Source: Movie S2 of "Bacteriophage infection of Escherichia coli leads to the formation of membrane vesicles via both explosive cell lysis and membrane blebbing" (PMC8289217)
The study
The authors add the virulent phages T4 or T7 to E. coli K-12 MG1655, film the bacteria by light microscopy, and ask whether infection is associated with the formation of membrane vesicles.

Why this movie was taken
It belongs to the first, population-level description of phage-treated cultures; companion movies show the other phage and a phage-buffer control. By file order this one is T7 phage, added to an early log-phase culture at a multiplicity of infection of 0.1. A sample taken just after phage addition was spotted on LB solidified with gellan gum and filmed at 37 °C. Single panel, phase contrast, no fluorescent marker. In the authors' key, black thin rods are live bacteria and grey, ghosted shapes are lysed cells. One frame per minute for 1 h; clock printed top left (0 to 60 min). The scale bar is unlabelled in the frames; the matching figure gives 20 µm.

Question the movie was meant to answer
Does the appearance or number of the bacteria change over the hour after phage is added, and if so, when and in how many cells?

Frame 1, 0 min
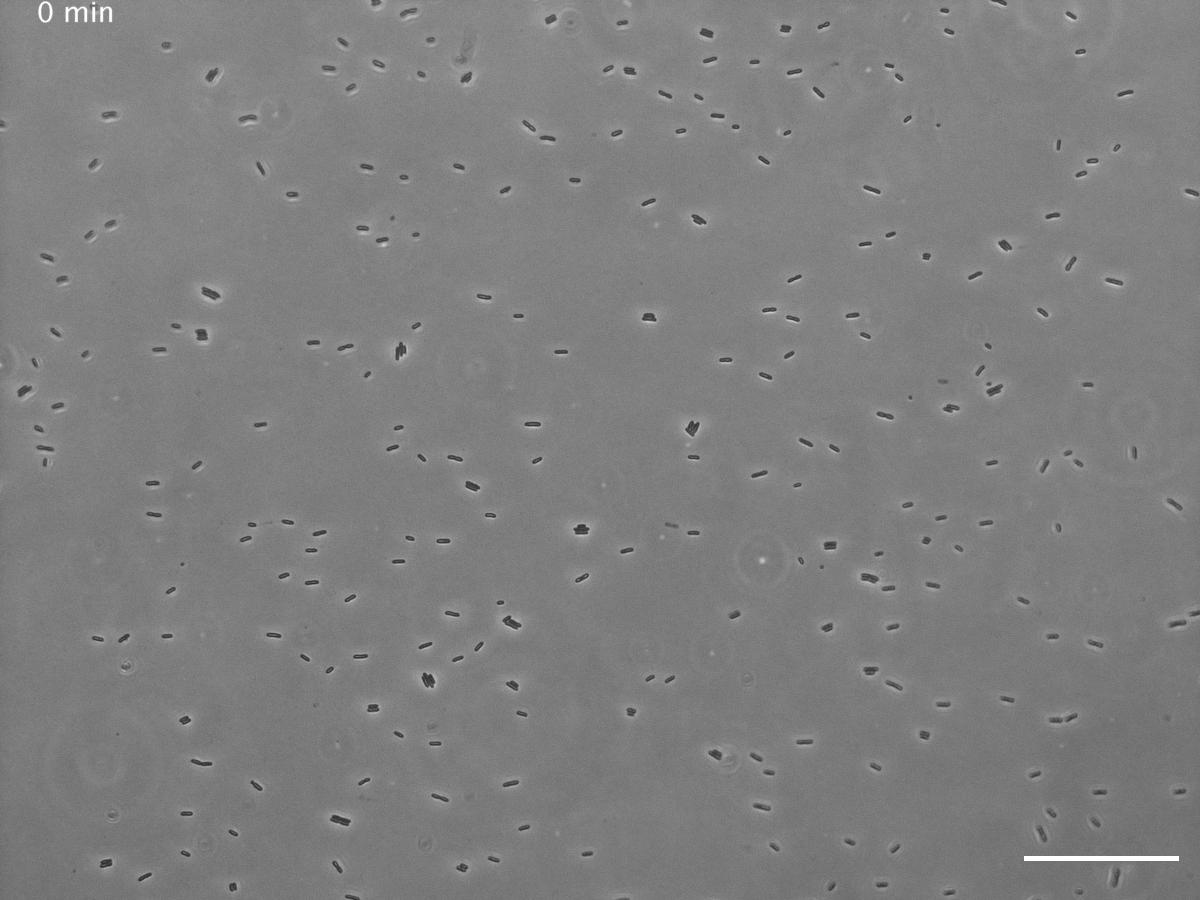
The system is a growing population of *E. coli* MG1655 sharing a surface with T7, a virus too small to be seen here. Each bacterium keeps a dense, protein-rich cytoplasm inside a turgid envelope, and this density makes it dark in phase contrast, so darkness serves as a readout of envelope integrity. Uninfected cells should elongate and divide; in the companion movie where no cell lyses, presumably the buffer control, cell area doubles in about 40–50 min. In other work, T7 binds lipopolysaccharide, injects its DNA, redirects transcription to its own polymerase and, after about 15 min in *E. coli* BL21 (PMC8365609), breaks the host open with holin, endolysin and spanins, releasing a hundred or more progeny. At a multiplicity of 0.1, at most about one cell in ten should be infected first; their progeny could then reach the remainder. The movie tests whether losses come in such waves, against continuing growth.

For now the population looks healthy. Nearly all cells are dark, short rods about 2 µm long, some with a midcell constriction suggesting division, lying singly or in small side-by-side groups. A few are pale: damaged, lysed before filming began, or out of focus. Infected cells cannot yet be told from uninfected ones.

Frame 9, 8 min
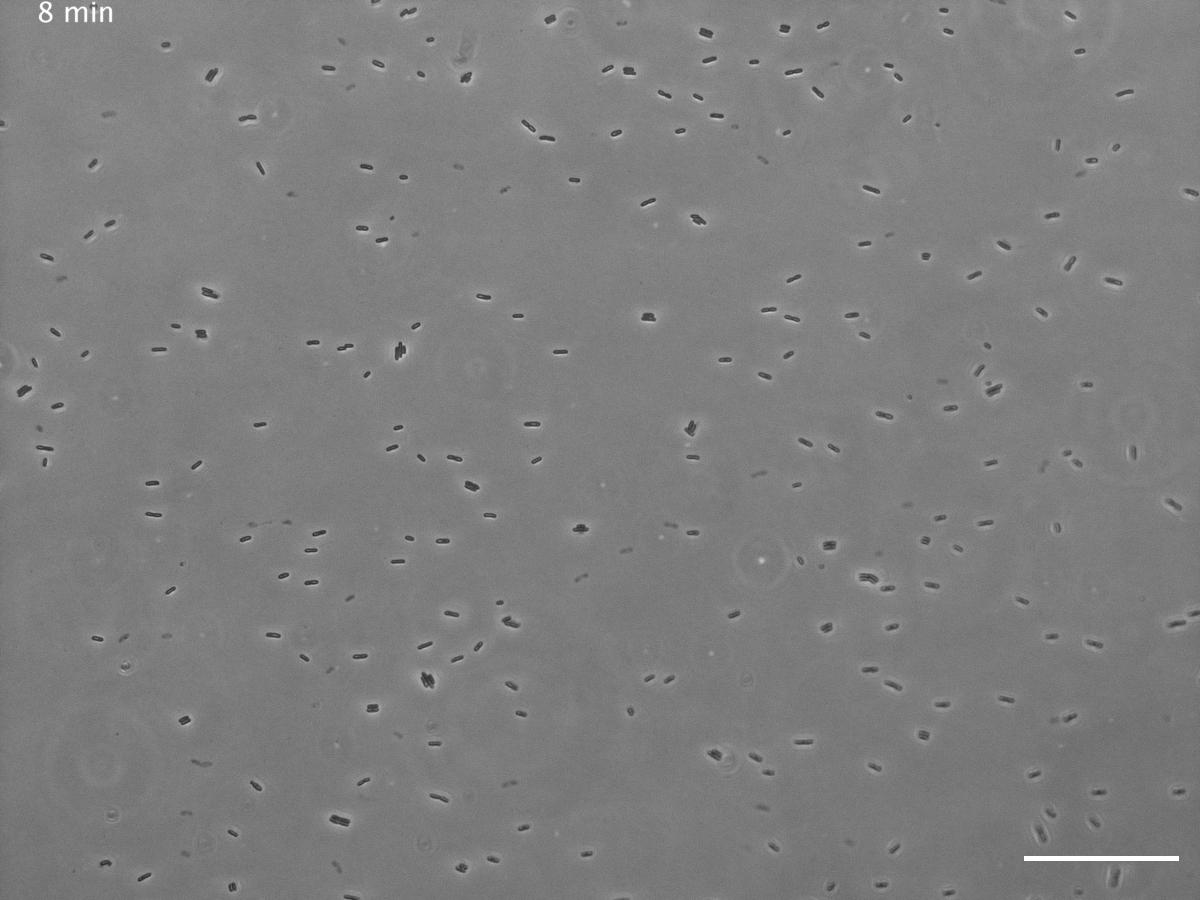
The first wave of lysis has begun. From about 3 min, scattered cells go from dark to pale, most within a single minute, leaving faint, roughly rod-shaped ghosts in place. By 8 min some 35 bodies, about 15% of the population, have lost their dense cytoplasm, and several side-by-side groups have lost members. The abruptness suggests that the envelope gives way suddenly, as expected when holin releases endolysin onto the peptidoglycan and spanins disrupt the outer membrane, rather than a slow leak.

The spread over several minutes probably reflects differing adsorption times and lysis timing. Because these cells lyse too early for a full T7 cycle, infection must have started before the clock, during sample preparation; some ghosts at 0 min may therefore already have been phage victims. Lysis from without is unlikely at so low a multiplicity. Most cells remain dark, but they have enlarged by less than about 5%, against about 9% over the same time in the companion culture that does not lyse. Some are therefore probably already infected and shut down, although slower growth in this preparation would look the same. Released progeny could now be infecting others unseen.

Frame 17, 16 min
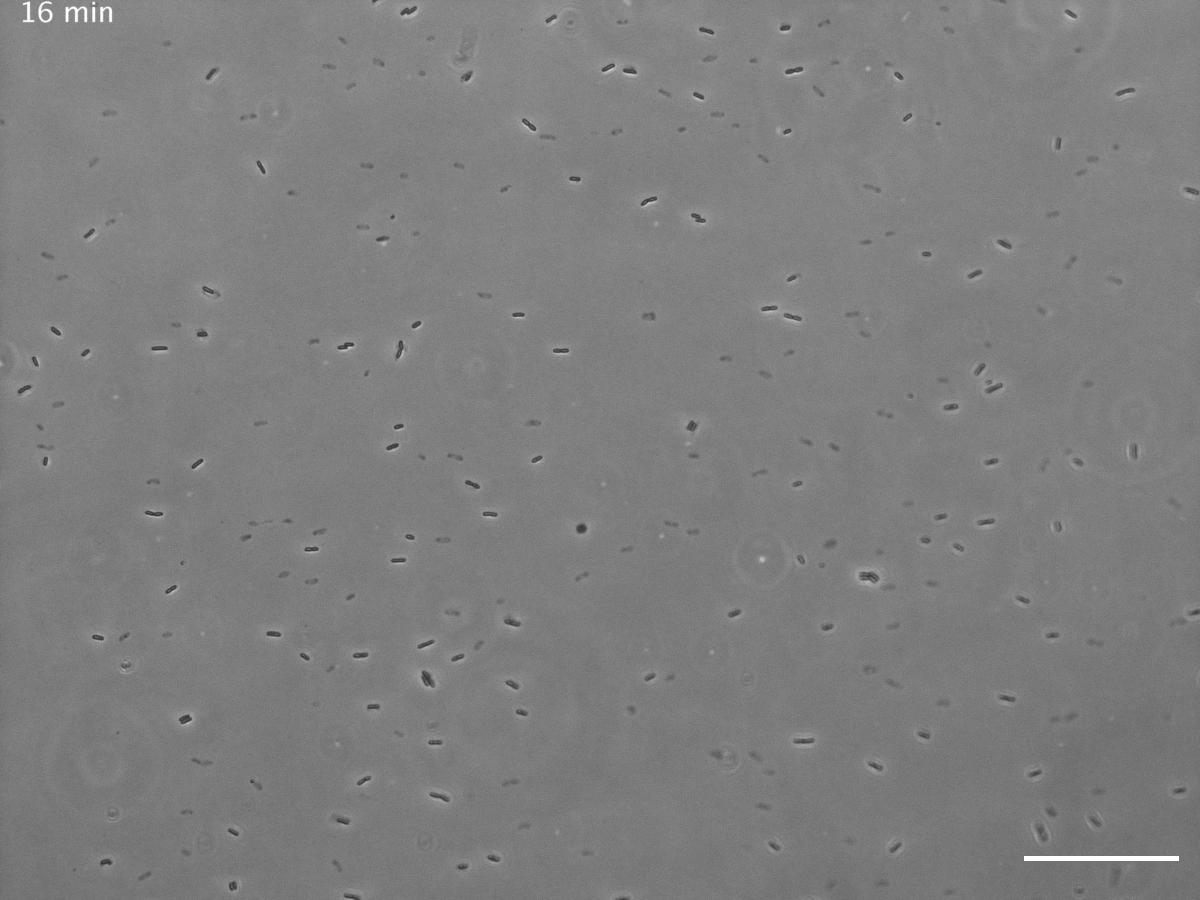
Lysis has spread from a minority to roughly half of the bacteria, and it sped up. About five cells a minute pale until 11 min; from 12 min the rate climbs to 10–19 a minute, highest near 15 min. About half of those still dark at 8 min are now ghosts.

This is far more than the tenth or so expected from the first infections. It may be a second wave, started by progeny of cells that burst before or early in filming; relative to the first lysis at 3 min that needs a cycle of only about 10–12 min. Alternatively, many of these cells were already infected near 0 min through a higher effective multiplicity: the timing suits a T7 cycle of about 15 min (PMC8365609), and the victims had barely grown beforehand. Cells that are still dark also grew slowly, so growth does not decide between the two.

Ghosts are scattered rather than clustered around early ones; phage diffusing in the liquid film could cross many cell lengths in minutes. Side-by-side groups break down piecemeal, some leaving one or two dark survivors. One group becomes a compact round dark body within a minute, between 13 and 14 min, keeping about the same projected area. It may be a wall-weakened cell that no longer holds a rod, or the group tipping up together.

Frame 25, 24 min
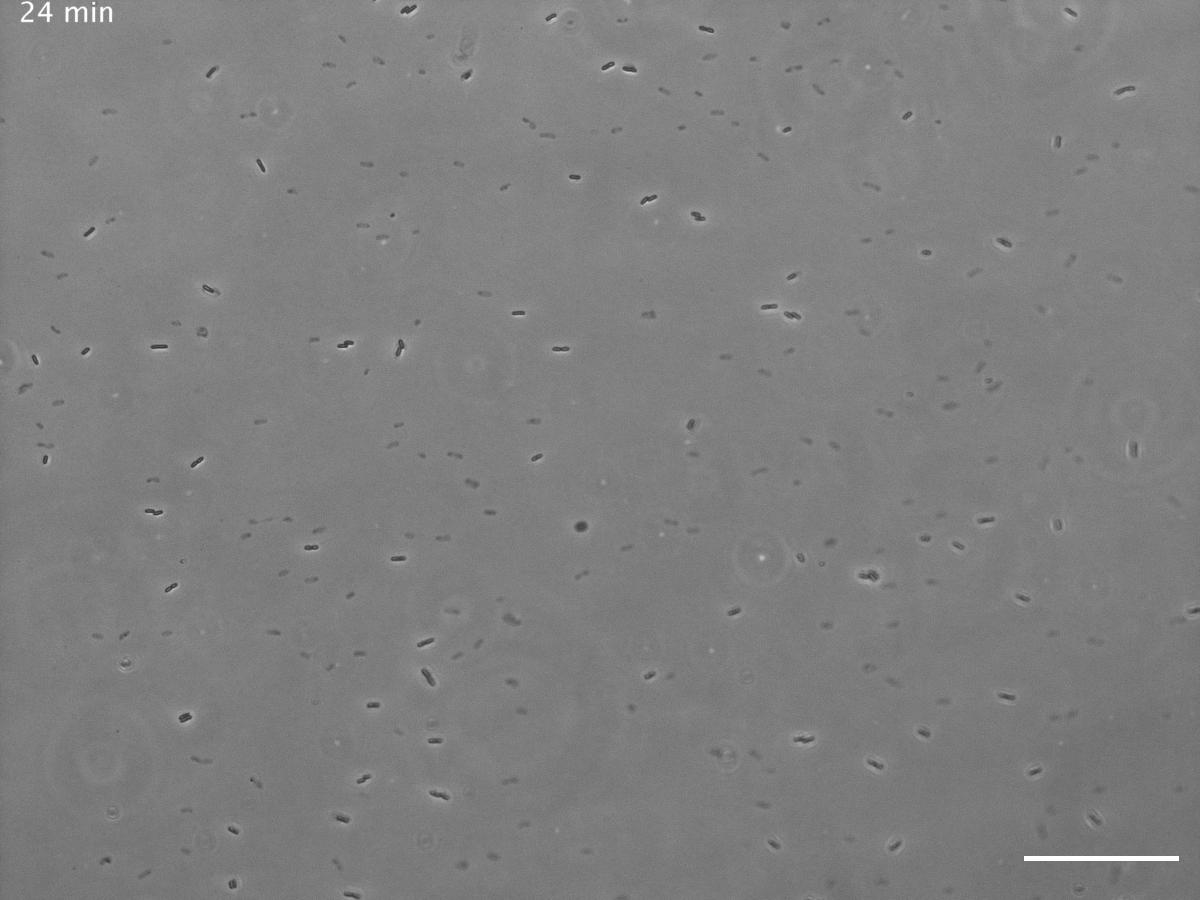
This large wave of lysis is running down, while some of the remaining bacteria still divide. Nearly 40% of the cells dark at 16 min lose their dense cytoplasm by 24 min, leaving almost a third of the original population intact. Most of these losses come by about 22 min, then only occasional cells pale, as expected if infections started together are now reaching their slowest lysis times.

Several survivors develop a midcell constriction, and a few straight rods kink into two joined cells, suggesting daughters separating. In other work T7 shuts down host gene expression and its Gp0.4 protein blocks the division protein FtsZ (PMC13423816), so these cells were probably uninfected until recently. They may have escaped by chance or by slow adsorption; resistance cannot be judged yet. If newly released phage reach them, they should lyse within roughly the next 10–15 min.

Ghosts keep their rod outline, so collapsed envelopes persist after the contents escape. The round body remains dark, so it has not lysed, but from about 23 min it is some 20% larger in projected area and less dense, as if taking up water.

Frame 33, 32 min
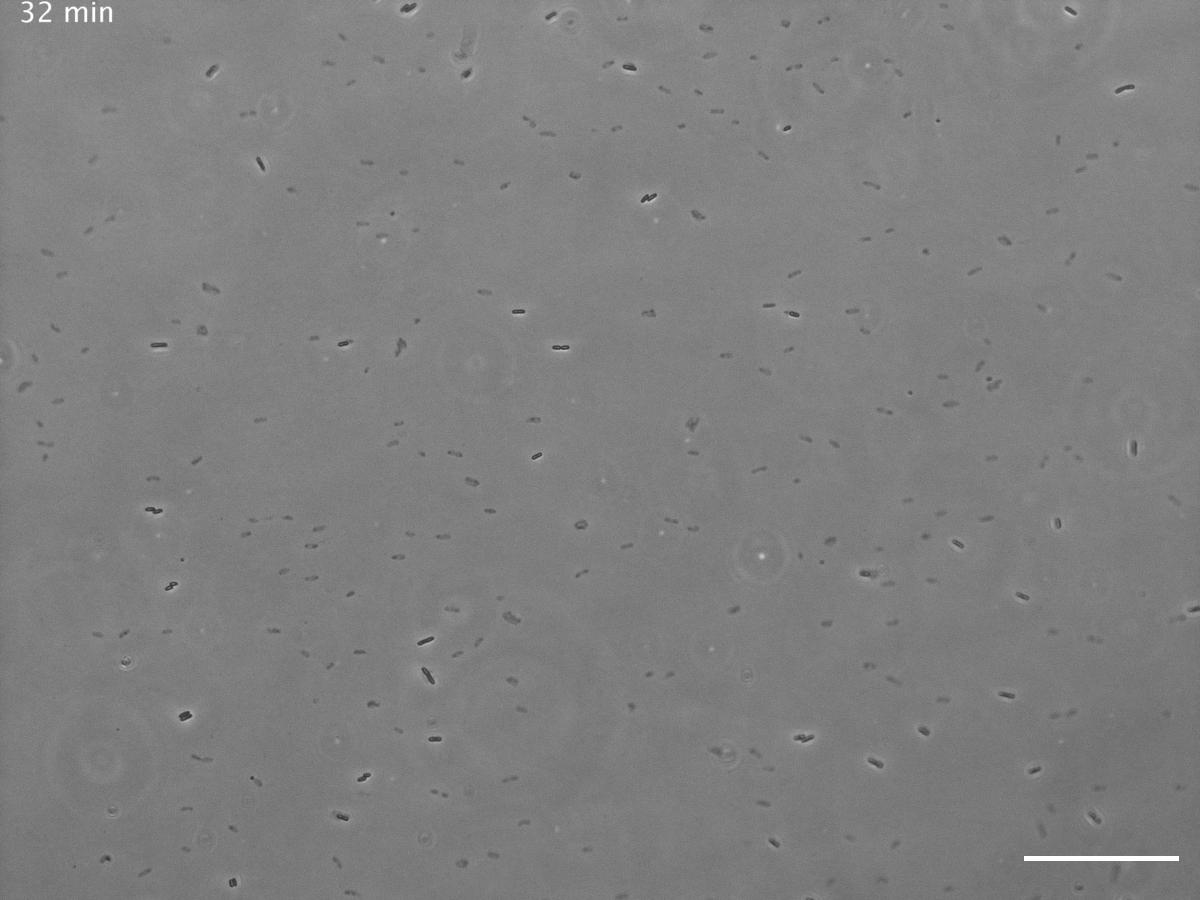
Lysis has picked up again modestly, now taking the cells that escaped the earlier large wave. Roughly 45% of the cells dark at 24 min have paled by 32 min, leaving about a sixth of the original population intact. The upturn begins at about 26 min and losses then come throughout. This fits the delay predicted if phage released in the earlier wave infected these survivors, so a further, less synchronous round is likely, although slow-lysing cells from that wave could contribute.

Several victims had been constricted or kinked, so recent division gave no lasting protection. In one such pair, one daughter loses its cytoplasm while the other stays dark, implying that septation had already separated their contents. A few survivors, including one rod that has newly kinked, still appear to be dividing and are probably uninfected or only just infected.

The round body, already swollen, pales within a single minute, between 25 and 26 min, and leaves a compact ghost. Its envelope had therefore held its contents until then, as expected for a wall-weakened cell that finally burst, although a group of cells giving way together is not excluded.

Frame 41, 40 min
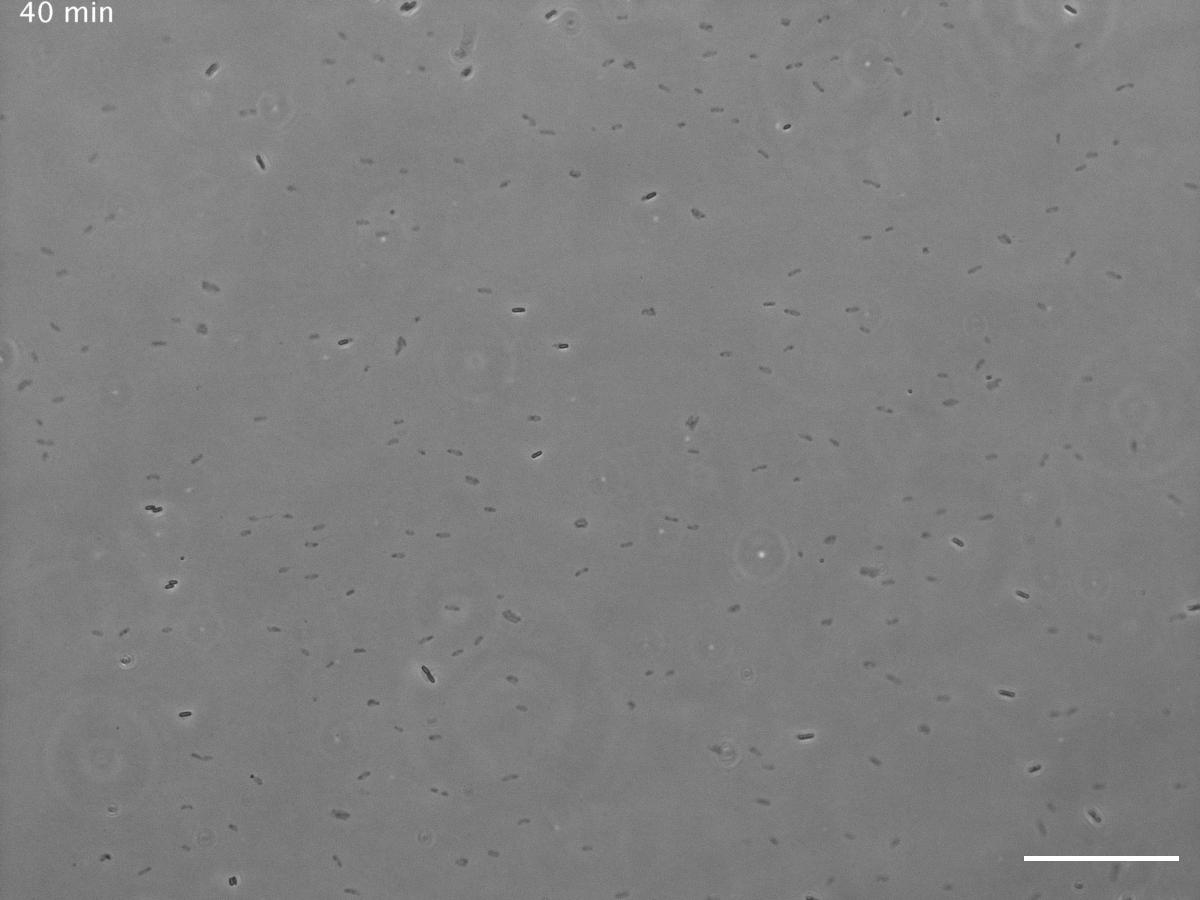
The latest round of lysis carries on through the interval at a slow, uneven pace. About 35% of the cells still dark at 32 min have lost their cytoplasm, leaving perhaps a tenth of the original population intact. Losses come a few at a time rather than as one burst, as expected now that infections, started at different times, have drifted out of step and few hosts remain.

Several touching pairs lose only one member. One constricted pair kinks at its joint at about 34 min, then one daughter loses its contents between 38 and 39 min while the other stays dark, again showing that their cytoplasms were separate and lysed on separate schedules.

Most surviving single rods have stopped enlarging, including several that had grown slowly earlier, so many are probably already infected with host growth shut down. A few pairs still behave like living cells: in one, the daughters slide from end to end toward side by side and together gain roughly a tenth in area. Some cells have stayed intact for the whole 40 min despite surrounding lysis, so late adsorption, physiological refractoriness or resistance all remain possible.

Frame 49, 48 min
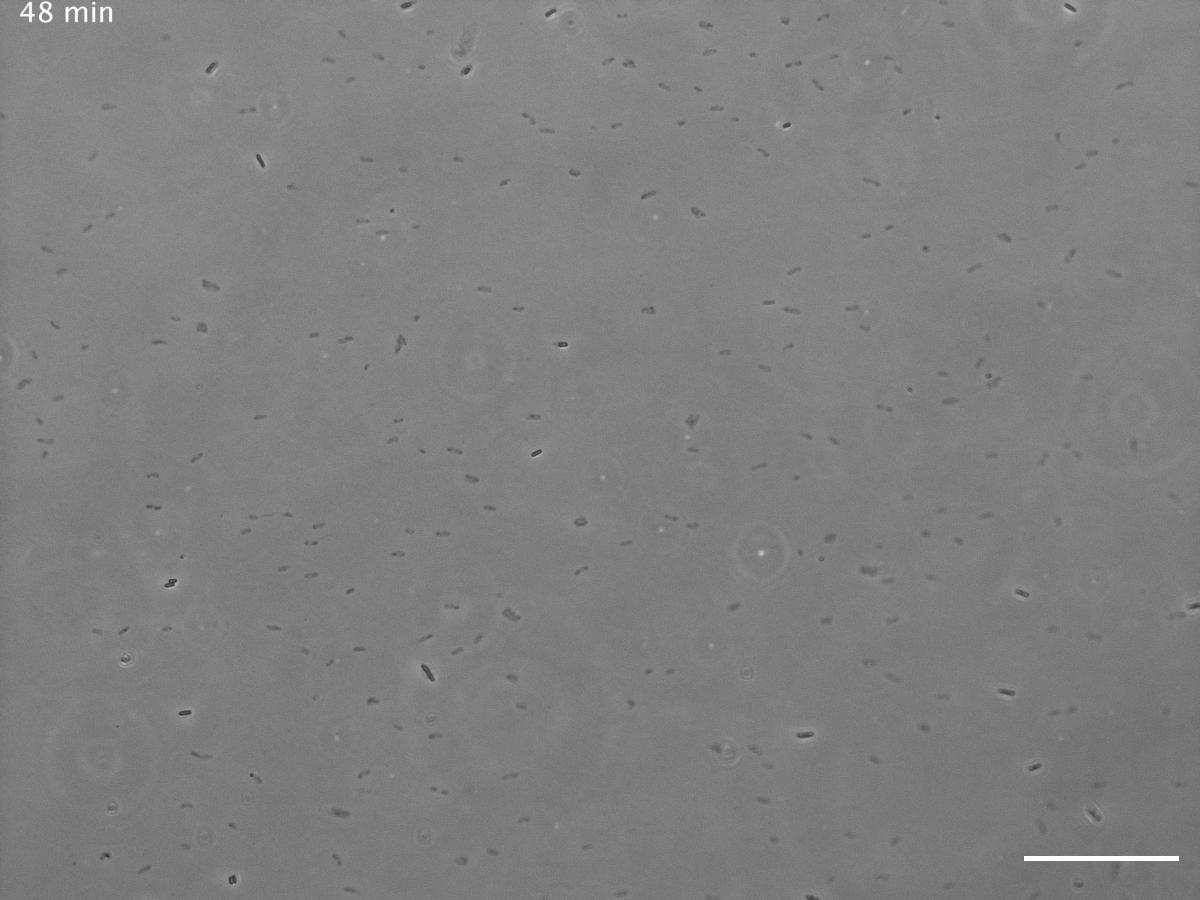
The latest round of lysis is running out, leaving a small residue of intact cells. Only about five of the two dozen or so bodies still dark at 40 min lose cells, well below the earlier pace, and all do so by about 45 min. After that no clear loss is visible. One touching pair again lyses in sequence: one member pales between 41 and 42 min and the other about two minutes later, between 43 and 44 min.

The single survivors, probably under a tenth of the original population, neither divide nor enlarge, whereas untreated cells in the companion movie gain about 15% in area in eight minutes. One pair of daughters still edges side by side and may be growing slightly. Genetically resistant cells should still grow, and such mutants are rare, so resistance is an unlikely explanation for most of the others. More probably they are slow-growing or damaged cells that support T7 poorly, or hosts whose infection stalled or started late; phage contact cannot be seen here.

Older ghosts keep their outlines, so the collapsed envelopes are not rapidly dissolving, and any vesicles shed from them are too small to resolve here.

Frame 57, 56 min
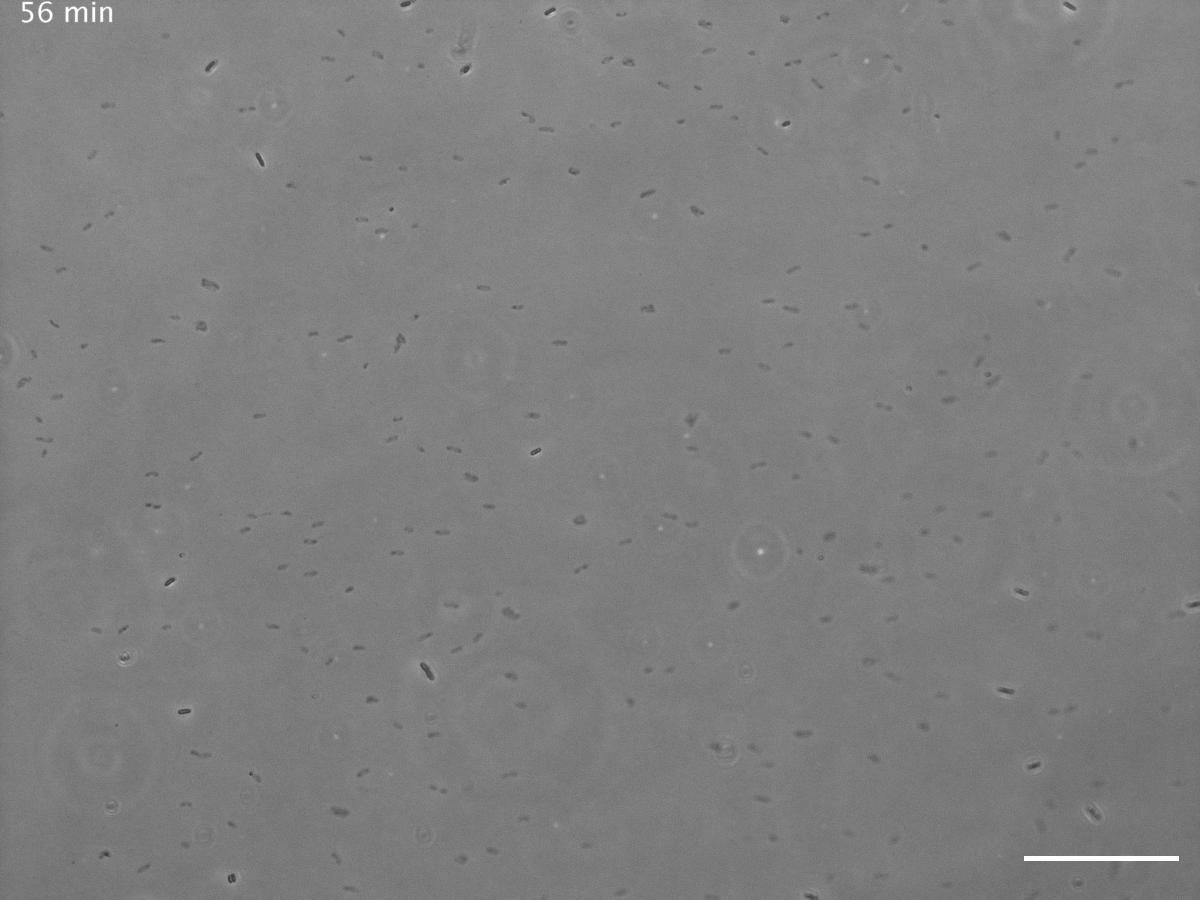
Lysis has not quite stopped: after a pause of several minutes, a few of the last intact cells are lost one at a time. A pair of daughters that had slid side by side becomes a single dark rod between 50 and 51 min; no clear ghost is left beside it, so the missing member probably lysed but may have come away. The daughter left dark when its sister lysed at 38–39 min loses its own dense cytoplasm between 51 and 52 min, and another rod does so between 53 and 54 min. Both leave rod-shaped ghosts.

My earlier suggestion that the residue mostly supports T7 poorly needs softening, because at least these cells reached abrupt lysis. With a cycle of about 10–15 min, they were probably infected around 36–44 min, when few hosts were left to renew the phage supply, or they carried a slow infection in poorly growing cells. For the two sisters, lysis 13 min apart means that they adsorbed phage separately or that an infection present before septation ran at very different speeds. These explanations cannot be separated here.

About 15 dark bodies remain, probably 5–7% of the original population. They show no clear elongation or division, so nothing yet suggests outgrowth of resistant cells.

